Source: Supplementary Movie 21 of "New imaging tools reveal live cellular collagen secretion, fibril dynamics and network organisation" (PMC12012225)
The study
The authors tag the type I collagen α2 chain with the fluorescent protein mNeonGreen (mNG-Col1α2, replacing the N-propeptide) and use live microscopy to follow collagen in cultured human cells, from transport inside the cell to deposition outside it.

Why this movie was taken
It belongs to the long time-lapse set on deposited collagen. Saos-2 human osteosarcoma cells, transiently transfected with mNG-Col1α2 and given ascorbic acid, were filmed by spinning disk confocal (100x oil lens, 488 nm excitation, 37 °C, 5% CO2). One panel, one channel, apparently in inverted grey: darker means more mNG-Col1α2 signal. Cell outlines are not labelled. Movies in this set were taken at one frame per 5 min; this file has about 215 frames, some possibly repeated. No clock or scale bar is visible in the frames seen; the scale of this crop is not known.

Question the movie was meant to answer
How does labelled extracellular collagen change in position, shape and intensity over hours, and how do neighbouring fibrils behave relative to each other?

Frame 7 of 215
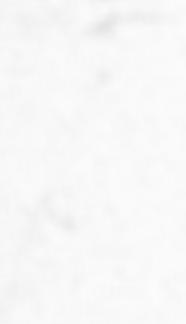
Saos-2 cells are osteoblast-like and build a type I collagen matrix, whose molecules are normally two α1 chains and one α2 chain wound into a triple helix. In the ER, ascorbic acid keeps prolyl hydroxylase active, so the helix is stable enough to leave for the Golgi and be secreted. Removal of the C-propeptide, usually placed outside the cell but seen inside it in one live-imaging study (PMC8860094), lets the molecules pack into fibrils, usually guided by fibronectin and integrins at the cell surface. Here mNeonGreen sits in place of the α2 N-propeptide, so signal marks labelled collagen, alone or co-assembled with the cells' own untagged chains. The experiment asks whether deposited fibrils stay put, or are pulled, bent, lengthened and joined as cells add collagen and exert traction on it.

The field holds very little labelled collagen so far. One long, gently curved strand with a denser end is the clearest candidate fibril, and no network connects it to anything. It moves into view over frames 1 to 7, but a compact spot well away from it shifts the same distance in the same direction, so the view or the whole layer is probably settling, rather than the strand being pulled. Their spacing holds for about 30 min at 5 min per frame, which suggests that this spot is attached material; by frame 7 it is a faint, short curved piece. Other faint spots come and go and could be small deposits or secretory carriers. Low signal does not prove an empty matrix, because untransfected neighbours' collagen is invisible.

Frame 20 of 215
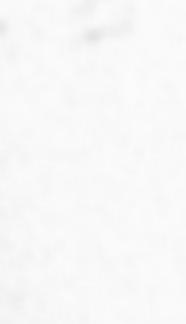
Two kinds of labelled collagen now separate by how long they last. The long strand persists for the whole interval, roughly an hour at 5 min per frame. Its dense end creeps slowly in the direction of the earlier shared drift, while its thin tail swings, straightens, arches and looks shorter now. That fits a fibril held at its dense end, probably by matrix or cell adhesions, with a looser tail moved by cells or fluid. The shortening need not mean loss, because a tail tilting out of the thin confocal section would also dim.

Elsewhere mNG-Col1α2 appears as spots that are gone within a few frames, including one strong, tailed spot that has now vanished. Such turnover suggests mobile material, perhaps secretory carriers or loose aggregates, rather than anchored matrix. The short curved piece is different: it had kept a fixed distance from the strand for about 30 min as a compact spot, then is lost by frame 8, so material that looked attached can detach, disperse or leave focus within about 5 min. No net matrix build-up is visible yet.

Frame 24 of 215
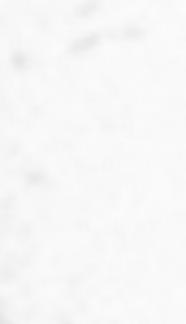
The labelled strand is stretching out or lying flatter, probably without much new collagen being added. Over about 20 min at 5 min per frame, its compact dense end becomes an elongated, paler segment reaching away from the tail, while the far end of the tail grows denser, leaving two thicker stretches joined by a faint bridge. Lower peak signal over a longer path fits a folded or tilted fibril being drawn out or rotating into the confocal section; cell traction could do either, though end-on growth is not excluded. The brief fading of the strand midway, followed by recovery, was probably focus drift. Because the dense end itself moved and changed shape, my earlier idea of a firm anchor there is weakened.

A second short piece beside the strand recurs through the interval, roughly parallel to the dense segment, so it may be a neighbouring fibril. Two spots away from the strand appear only in the latest frame, consistent with mobile material rather than established matrix.

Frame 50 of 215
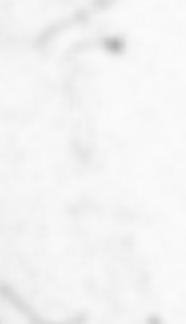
The labelled matrix is starting to build up. Over roughly two hours at 5 min per frame, the short neighbour suspected earlier becomes a long curved fibril, in pieces at first, then continuous from about frame 41, running alongside the original strand without visibly merging. A third strand has appeared at the lower edge, first as a dense piece around frames 34 to 36, and holds its place from about frame 43. Newly assembled collagen would explain this, but existing fibrils pulled into the field or focal plane could look similar.

Between these strands, strong mNG-Col1α2 spots appear at frames 27 and 31, crowd in from about frame 33, and keep changing position from frame to frame; weaker ones still turn over at the end. Many lie along one lengthwise path, so a cell process carrying secretory cargo has probably extended here, though unlabelled outlines leave this a guess. The original strand persists, faint and now arched, with a strong spot at one end. That spot is new in this frame, so it could be collagen being added or a carrier passing by.

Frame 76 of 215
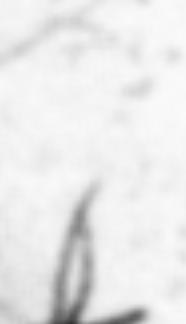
Labelled matrix is now extending quickly from a dense mNG-Col1α2 focus at the lower edge. Over about two hours at 5 min per frame, one fibril lengthens steadily into the empty area from frame 59 onward. A fainter neighbour first diverges from it, then runs parallel and bows; by frame 76 it is denser and meets the first near its tip, enclosing a narrow gap. Another branch thickens sideways from the same base.

Signal rises while the fibrils lengthen, so stretching of a fixed amount of collagen is unlikely to explain this alone. Collagen is probably being added, or more fibril pulled into the field by cell traction; the sideways branch shifting slightly inward supports some pulling. Contact at the tip could be early bundling or just overlap. The earlier lower strand fades beside this focus, perhaps drawn into it or out of focus.

The upper neighbouring fibril lengthens into a stable arch, while the original strand is reduced to a faint fragment beneath it; its strong end spot is gone, favouring a passing carrier or loose aggregate.

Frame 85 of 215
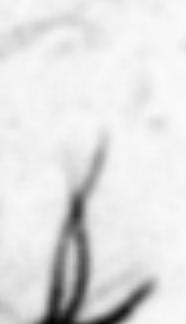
The two neighbouring fibrils now share a lasting, strengthening contact, and labelled collagen extends beyond it. Over about 45 min at 5 min per frame, their junction becomes a short dense segment that stays nearly in place while the tip advances, mostly early, then pauses and advances again. From about frame 83 a faint second arm emerges on the opposite side, making a narrow X. The fibrils therefore probably cross after running together briefly; overlap alone would raise signal there, so lateral fusion is unproven. The gap below stays open, arguing against complete zippering so far.

Both fibrils gain mNG-Col1α2 along their lengths, and the side branch lengthens, thickens and curves up toward them, with a faint parallel strand appearing beside it. This fits continued collagen addition plus probable cell traction. The upper arch instead broadens without clearly gaining or losing signal, perhaps loosening or lying slightly out of focus, so the gain lower down is not a field-wide change. The separate spots still come and go.

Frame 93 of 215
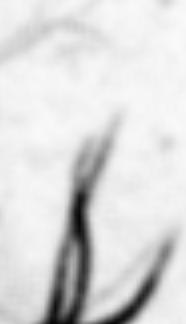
The paired fibrils are being brought into closer alignment, now on both sides of their contact. Over about 40 min at 5 min per frame, the faint second arm gains mNG-Col1α2 and swings toward the first, turning the open X into a narrow fork. The dense contact also lengthens at both ends and shortens the gap below, so my earlier argument against zippering is weakened. Lateral association, with collagen added along existing fibrils, fits this better than a fixed crossing; cell traction could swing the arm, and true fusion remains unresolved. The leading tip stalls until about frame 90, then advances.

The side branch abruptly turns upward between frames 86 and 88, first with a faint tip that then fills in and extends. Such a fast bend is probably traction or part of the fibril entering focus, with collagen addition contributing afterward. The faint strand beside it now spans the curve like a chord and approaches its distal part, while the upper arch persists without gaining signal.

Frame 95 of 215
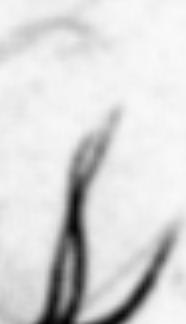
The paired fibrils now make a second contact above the first. Over about 10 min at 5 min per frame, the shorter arm of the fork gains some mNG-Col1α2 and its end curves inward, until by frame 95 it touches or overlaps the longer arm partway along. The open fork becomes a small closed eye, while the dense contact below keeps its extent and gains signal. Association at separate points, with bowed stretches left between them, suggests the fibrils are twisting around each other or joining in patches rather than zippering evenly from one end. Overlap in projection remains possible, and two frames cannot show that the new contact will last.

The leading tip also advances, mostly in the first of the two steps, at about its recent pace, so lengthening and rearrangement proceed together. The pair leans slightly away from the side branch, whose own tip extends a little outward; opposite movements argue against simple stage drift and fit local traction, probably by unlabelled cells. The lower gap stays open, and the isolated spots still turn over.

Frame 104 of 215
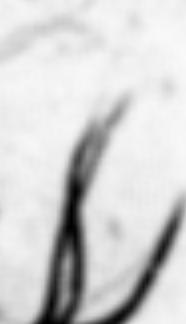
The paired fibrils hold their second contact, and labelled collagen now builds mainly along the shorter arm. Over about 45 min at 5 min per frame, this arm gains mNG-Col1α2, mostly from frame 99, and becomes denser than the longer arm beside it. The eye narrows and partly fills but does not clearly seal. By frames 103 to 104 a faint extension continues past the upper contact, diverging from the leading tip. My earlier picture of the arm ending there is therefore probably wrong: the fibrils more likely cross or twist around each other, though a fibril tilting into focus could look similar. The leading tip is nearly still until frame 99, then advances.

The side branch straightens and reaches the field edge while its distal part fills in. Since it thickens as it extends, collagen addition probably accompanies traction. The faint chord strand gains no signal, and the lower gap stays open, so growth is selective and bundling remains patchy.

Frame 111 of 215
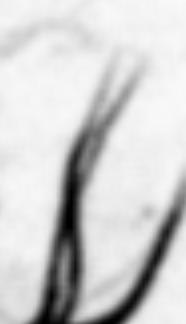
The pair is now lengthening at two tips instead of one. Over about 35 min at 5 min per frame, the faint extension beyond the upper contact grows into a continuous strand that draws level with the leading tip by frames 110 to 111. The leading tip advances mostly between frames 105 and 109, then its faint end shows no clear further gain. A persistent second arm strengthens the case that the fibrils cross or twist repeatedly, although one bundle splaying into two at its end would look similar.

Both new arms are paler than the shafts behind them, so they probably hold less collagen and are still thin, or lie slightly out of focus. The shafts do not pale as the tips lengthen, which argues against stretching alone. Added collagen, or fibril sliding up from the base under traction, fits better; similar headings could reflect a shared, unseen cell process.

The lower gap stays open. The side branch extends further along the field edge, while the chord strand gains no clear signal.

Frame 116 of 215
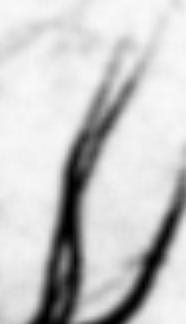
The leading tip is extending again, and its trailing portion fills in behind it. Over about 25 min at 5 min per frame, a very faint extension appears ahead of the tip around frame 114, reaches nearly to the field's upper edge by frame 115 and persists at frame 116. Such a fast, pale advance suggests thin fibril laid or drawn along a path, or fibril tilting into focus, with collagen added later. The shorter arm lengthens less but gains mNG-Col1α2; its end carries a denser spot at frame 115 and a faint hook toward its partner at frame 116. That could be added collagen, a bending tip or a passing carrier.

A strong tailed spot straddles the side branch only at frame 116. It resembles the earlier mobile material, so delivery to the fibril is possible but unproven; chance overlap fits equally well. The branch and chord strand otherwise hold their positions. The lower gap shortens slightly and looks partly bridged, consistent with patchy association.

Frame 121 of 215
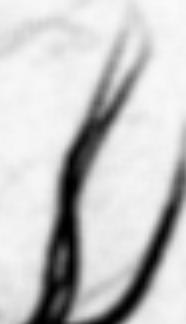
The thin end of the leading arm is swinging round toward the shorter arm, and the two appear to meet for a third time. Over about 25 min at 5 min per frame, this pale end turns upright by frame 118, kinks sharply against the denser shaft by frame 119, then tips inward at frame 121. The shorter arm lengthens toward it, and the two enclose a long second eye. Since the shaft stays nearly straight, the thin end is probably more flexible and pulled by an unseen cell; growth along a new path or overlap in projection remains possible.

The first eye gains mNG-Col1α2 and largely fills by frame 121, consistent with closer association or added collagen, though overlap could look the same. The lower gap is now cut in two: the partial bridge seen earlier becomes a dense cross-link by about frame 119, leaving a smaller open eye on either side. The pair is therefore associating near its base as well, again in patches.

The hook at frame 116 did not last. The tailed spot on the side branch was gone by the next frame, leaving no local thickening, which favours passing material over stable addition there.

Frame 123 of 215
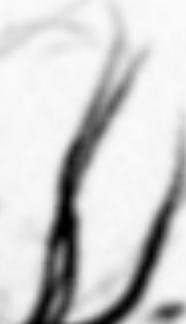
A labelled cell, or a thin part of one, has probably withdrawn from around the fibrils. The mNG-Col1α2 haze that had thickened between the pair and the side branch collapses between frames 121 and 123, about 10 min, to near the level of empty field. The scattered spots nearly disappear with it; a strong one beside the branch is seen only at frame 123. The fibrils and the upper arch keep most of their signal, so bleaching or general focus loss does not explain this. Haze and spots leaving together suggest that they were ER and secretory carriers inside that cell rather than matrix.

In the same frames, the pale end that was swinging off the leading arm comes to continue from the shorter arm, leaving the leading arm with a free tip. At frame 122 the link at the former kink is nearly gone, and by frame 123 the shorter arm curves smoothly up to the field's upper edge. The thin fibril may have been pulled loose from the kink as the cell withdrew; alternatively, two strands merely overlapped there and one moved.

The upper shafts pale slightly at frame 123, which a small focus shift could cause. The cross-link still divides the lower gap, and both halves look clearer. The chord strand fades into a vague patch.

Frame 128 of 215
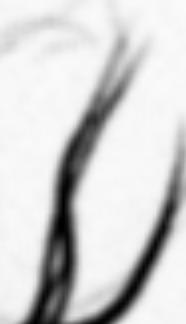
The paired fibrils are associating further along their length, so their fork now opens nearer the tips. Over about 25 min at 5 min per frame, a dense contact returns at the fork by frames 124 to 125, after dimming at frame 123, then shifts tipward, leaving a narrow, partly filled eye behind it. Lateral association or twisting fits this patchy advance, although crossing in projection could also raise signal there. The cross-link in the lower gap persists, with an open eye on each side.

No haze and almost no mobile spots remain from frame 124, so the labelled cell material stays away. The fibrils no longer gain signal overall, and the leading arm's pale tip extends only a little. That fits loss of a local collagen source, but the gain had begun to slow before the cell left, so the link is tentative. Rearrangement nevertheless continues.

The leading arm bends outward at frames 124 to 126, then straightens; the shorter arm also straightens, and its thin continuation fades beyond a denser end, perhaps leaving focus. The side branch shifts slightly outward into a smoother bow, probably under traction. The chord strand sharpens at frame 124, then survives only as a faint trace near the branch's base, perhaps drawn against it.

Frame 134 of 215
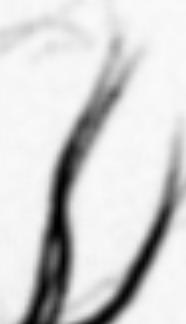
The collagen network mostly holds its architecture over about 30 min at 5 min per frame, with neither arm clearly lengthening and no mobile spots or haze around it. The dense contact above the lower gap and the cross-link dividing that gap both persist, so this patchy association is stable rather than zippering onward. The newer contact at the fork is less settled: it loses mNG-Col1α2 density by frame 134, while a denser patch lies further tipward on the leading arm. The fibrils may be sliding or twisting there, or tilting slightly through focus; the modest change does not show firm bundling.

The shorter arm's thin continuation persists throughout, so its fading earlier did not mean detachment. The chord strand also survives and is clearer at frame 134, arguing that it was not absorbed against the branch.

In the last frame the lower parts of the pair and side branch shift sideways together while the upper arch stays almost still. This difference argues against stage drift and suggests a pull on the fibrils near their shared base, probably by cell traction. A faint strand beside the branch's distal part may simply have entered view with that shift.

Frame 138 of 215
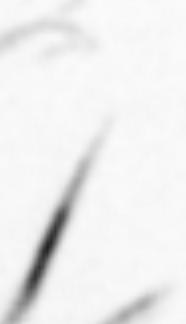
The collagen pair and side branch are being pulled toward and past their shared base, probably by strong traction from an unseen cell there. Over about 20 min at 5 min per frame, the sideways shift at their base grows at frame 135, then the pair closes into one narrow dense strand by frame 136, with a bend near its lower contact, while the branch swings outward and down. By frame 138 the pair is a straight, tapering strand ending mid-field, and only the branch's pale tip remains in view. Straightening of the bends fits a strand under tension. Labelled cell material left this area about an hour earlier, so a retracting cell still attached to the fibrils outside the field is one candidate.

The upper arch stays in place with little change in signal, arguing against stage drift or general refocusing. The pair and the branch pale sharply at frame 137, but part of the pair is dense again at frame 138, so tilting through the focal section is likelier than collagen degradation. The narrowing could be tension-driven bundling or a rotated pair seen edge-on.

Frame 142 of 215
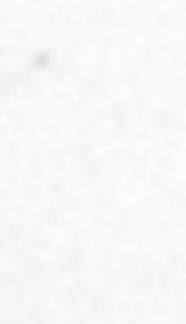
The traction event has now cleared nearly all labelled collagen from this field, probably by dragging the fibrils out of it rather than by degrading them. The paired strand and the branch tip disappear completely between frames 138 and 139, about 5 min, which continues their earlier pull toward the shared base. The upper arch is nearly unchanged across that step, so bleaching or general focus loss does not explain it. Proteolysis or uptake would also be expected to leave fragments, though the fibrils could have been lifted out of the confocal section.

The arch holds its shape through frame 140, then flattens into a short segment at frame 141. By frame 142 it is reduced to a faint spot with a trace of tail toward the near side edge, and the strand above it is gone. This later collapse suggests that lost tension or a second pull reached this matrix too, perhaps as an unseen cell retracted or detached. Because everything here fades together, a focus shift may contribute.

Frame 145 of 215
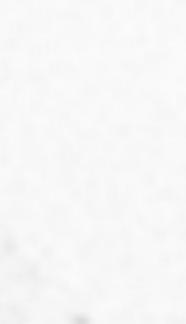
The last remnant of the upper arch has now gone too, leaving no clear labelled fibril in this field. Its spot and faint tail are absent by frame 143, within about 5 min at 5 min per frame, without visible fragments near its former place. The remnant was already small and beside the near side edge, so it could have been pulled out of view by the same traction, lifted out of the confocal section, or been loose material that drifted away; local degradation is not excluded.

New mNG-Col1α2 signal then appears at the lower edge: a small spot at frame 143 that is gone at frame 144, and by frame 145 another compact spot with weak, diffuse patches beside it. Spots that change place between frames, together with haze, resemble the mobile material seen earlier, so a labelled cell edge may be coming back from that side. Retracted collagen moving back, or loose aggregates, could also explain it; nothing here shows renewed deposition.

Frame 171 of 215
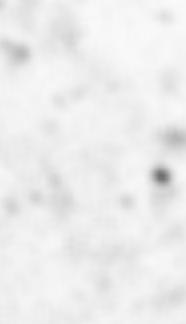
Labelled cell material has probably spread back over the field, but no matrix is rebuilt. Over about two hours at 5 min per frame, mNG-Col1α2 haze and spots enter from the lower edge at frame 146, advance upward, and reach the upper part by about frames 153 to 158, so the front crosses the field in under an hour. A cell edge advancing with collagen in its ER and secretory carriers would explain this; out-of-focus material or loose aggregates could look similar.

Most spots and short rods change place from frame to frame. One diffuse, elongated body near the lower edge stays roughly in place from about frame 148 to 155, then fades, so some material lingers, yet no fibril grows from it. Spots become weak and few around frames 160 to 163, then return in greater number, with a patchy haze by frames 167 to 171. A large cup-shaped body with a beaded tail at frame 167 is gone by frame 171, so it was probably a passing compartment, carrier cluster or aggregate rather than anchored collagen.

The lower-edge spot at frame 145 led to no returning fibril, so retracted collagen moving back is less likely than a returning cell.

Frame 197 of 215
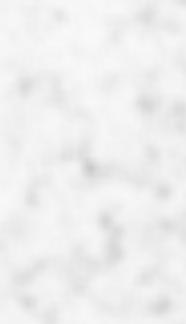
The collagen field stays in its mobile state: over a little more than two hours at 5 min per frame, no fibril is re-established. The strong mNG-Col1α2 spot of frame 171 is gone by the next frame. Similar strong spots or rods recur, for example at frames 184, 186, 190 and 196, each in a new place, while weaker spots and short rods turn over around them. Anchored matrix should have persisted, as the earlier fibrils did for hours, so this material is more likely secretory carriers, other compartments or loose aggregates.

By frame 197 strong spots are absent, and many weak ones, some in short curved chains, lie around paler gaps. A thin part of a labelled cell, with collagen in its ER and carriers, would fit this pattern and the continuing haze, but out-of-focus material could look similar. The chains do not last between frames, so they are not evidence of new fibrils. If a labelled cell is present, collagen inside it has not yet become lasting labelled matrix here; untagged collagen would go unseen.

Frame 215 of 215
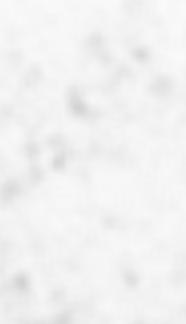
A labelled cell edge has probably pushed into the lower half of the field and withdrawn again, leaving no lasting collagen. Over about 90 min at 5 min per frame, scattered spots and short rods keep turning over until frame 203. By frame 206 an mNG-Col1α2 haze rises from the lower edge, and at frames 209 to 210 that half holds curved, branching strands around pale gaps, while the upper half stays sparse. By frame 212 the strands are gone. Such a brief, net-like pattern fits ER and secretory carriers in a thin protrusion better than newly anchored matrix; retracted fibrils swept back briefly, or a focus shift, could look similar.

The movie ends with a few weak spots, so the field never regains the fibrils it lost around frames 135 to 143. Here, labelled fibrils lengthened, gained signal and associated in patches over hours while labelled cell material lay around them, stopped gaining signal by the time that material withdrew, and were pulled away about an hour later within minutes, probably by cell traction. Untagged collagen may still remain unseen.

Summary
Saos-2 cells secrete type I collagen, which assembles into extracellular fibrils that cells can also pull. Times assume 5 min per frame. Early on (frame 7, about 0.5 h) the field held one labelled strand and mostly transient mNG-Col1α2 spots. By about 4 h a neighbouring fibril had formed or been drawn in. From about 5 h, fibrils lengthened from a dense focus at the lower edge while gaining signal, so added collagen or more fibril fed in from the base fits better than stretching alone. Two of them made a lasting contact by 7 h (frame 85), then associated in patches, including a cross-link within their lower gap by about 9.9 h (frame 119), while a side branch bent and thickened. At about 10.1 to 10.3 h (frames 121 to 124) the haze and mobile spots around the fibrils vanished while the fibrils stayed, so a labelled cell had probably withdrawn. About an hour later (frames 134 to 139) the pair and branch were pulled toward their base and left view, probably by cell traction. The upper arch followed by frame 143. Haze and spots returned from the lower edge from about 12.2 h (frame 146), but until the end, near 18 h, only mobile spots and a brief net-like pattern appeared.

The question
Partly answered. Position and shape are clear: labelled fibrils lengthen, bend and swing over hours (frames 57 to 121), hold until about frame 133, then leave within minutes (frames 134 to 139). Intensity rises along fibrils as they lengthen (frames 76 to about 116), then levels off by about frame 121; the densest stretches are near the display limit, and new deposition cannot be separated from sliding, bundling or movement into focus. Neighbours associate selectively: the pair keeps a dense contact from frame 85 to at least frame 134, and the gap near its base is cut in two by a persistent cross-link rather than closing evenly; contacts nearer the tips shift or fail (frames 121 to 123). The side branch stays separate. Fusion, twisting and overlap are not resolved. Cell outlines are unlabelled, so the source of force remains inferred.

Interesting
1. *Patchy association.* The paired fibrils meet at separate points with eyes between them (frames 95 to 134). They could be twisting or joining at local adhesive sites. The pattern is well supported, its cause is not. Test with z-stacks, super-resolution or correlative electron microscopy, and by perturbing lysyl oxidase or decorin.

2. *Cell withdrawal, then abrupt removal of fibrils.* About 6 h of growth was cleared within about 25 min, an hour after the labelled haze left, while the upper arch initially stayed, which argues against drift, bleaching or general focus loss. Another movie of the series with the same frame count, probably a second crop of the same recording, loses a sharp-edged haze at the same frames, and its fibrils straighten and are swept aside around frames 133 to 136. A retracting cell still attached to the fibrils is therefore likely; lifting out of the section remains possible. In other osteoblast cultures, local fibril motions are also attributed to cell-generated forces (PMC6759523). Test with a membrane or actin label, volumetric imaging, and blebbistatin or a β1-integrin-blocking antibody.

3. *No lasting redeposition.* Labelled cell material seems to re-enter after the clearance, and spots continue for nearly 6 h without a visible new fibril. In other work collagen I fibrils do not form without fibronectin (PMC2577133), so nucleation here may need retained matrix or fibronectin, or the cargo may not be secreted here. This is tentative: one small field, untagged collagen unseen. Test by co-imaging fibronectin, ER and carrier markers, and by mechanically removing fibrils, then tracking redeposition with and without added fibronectin.

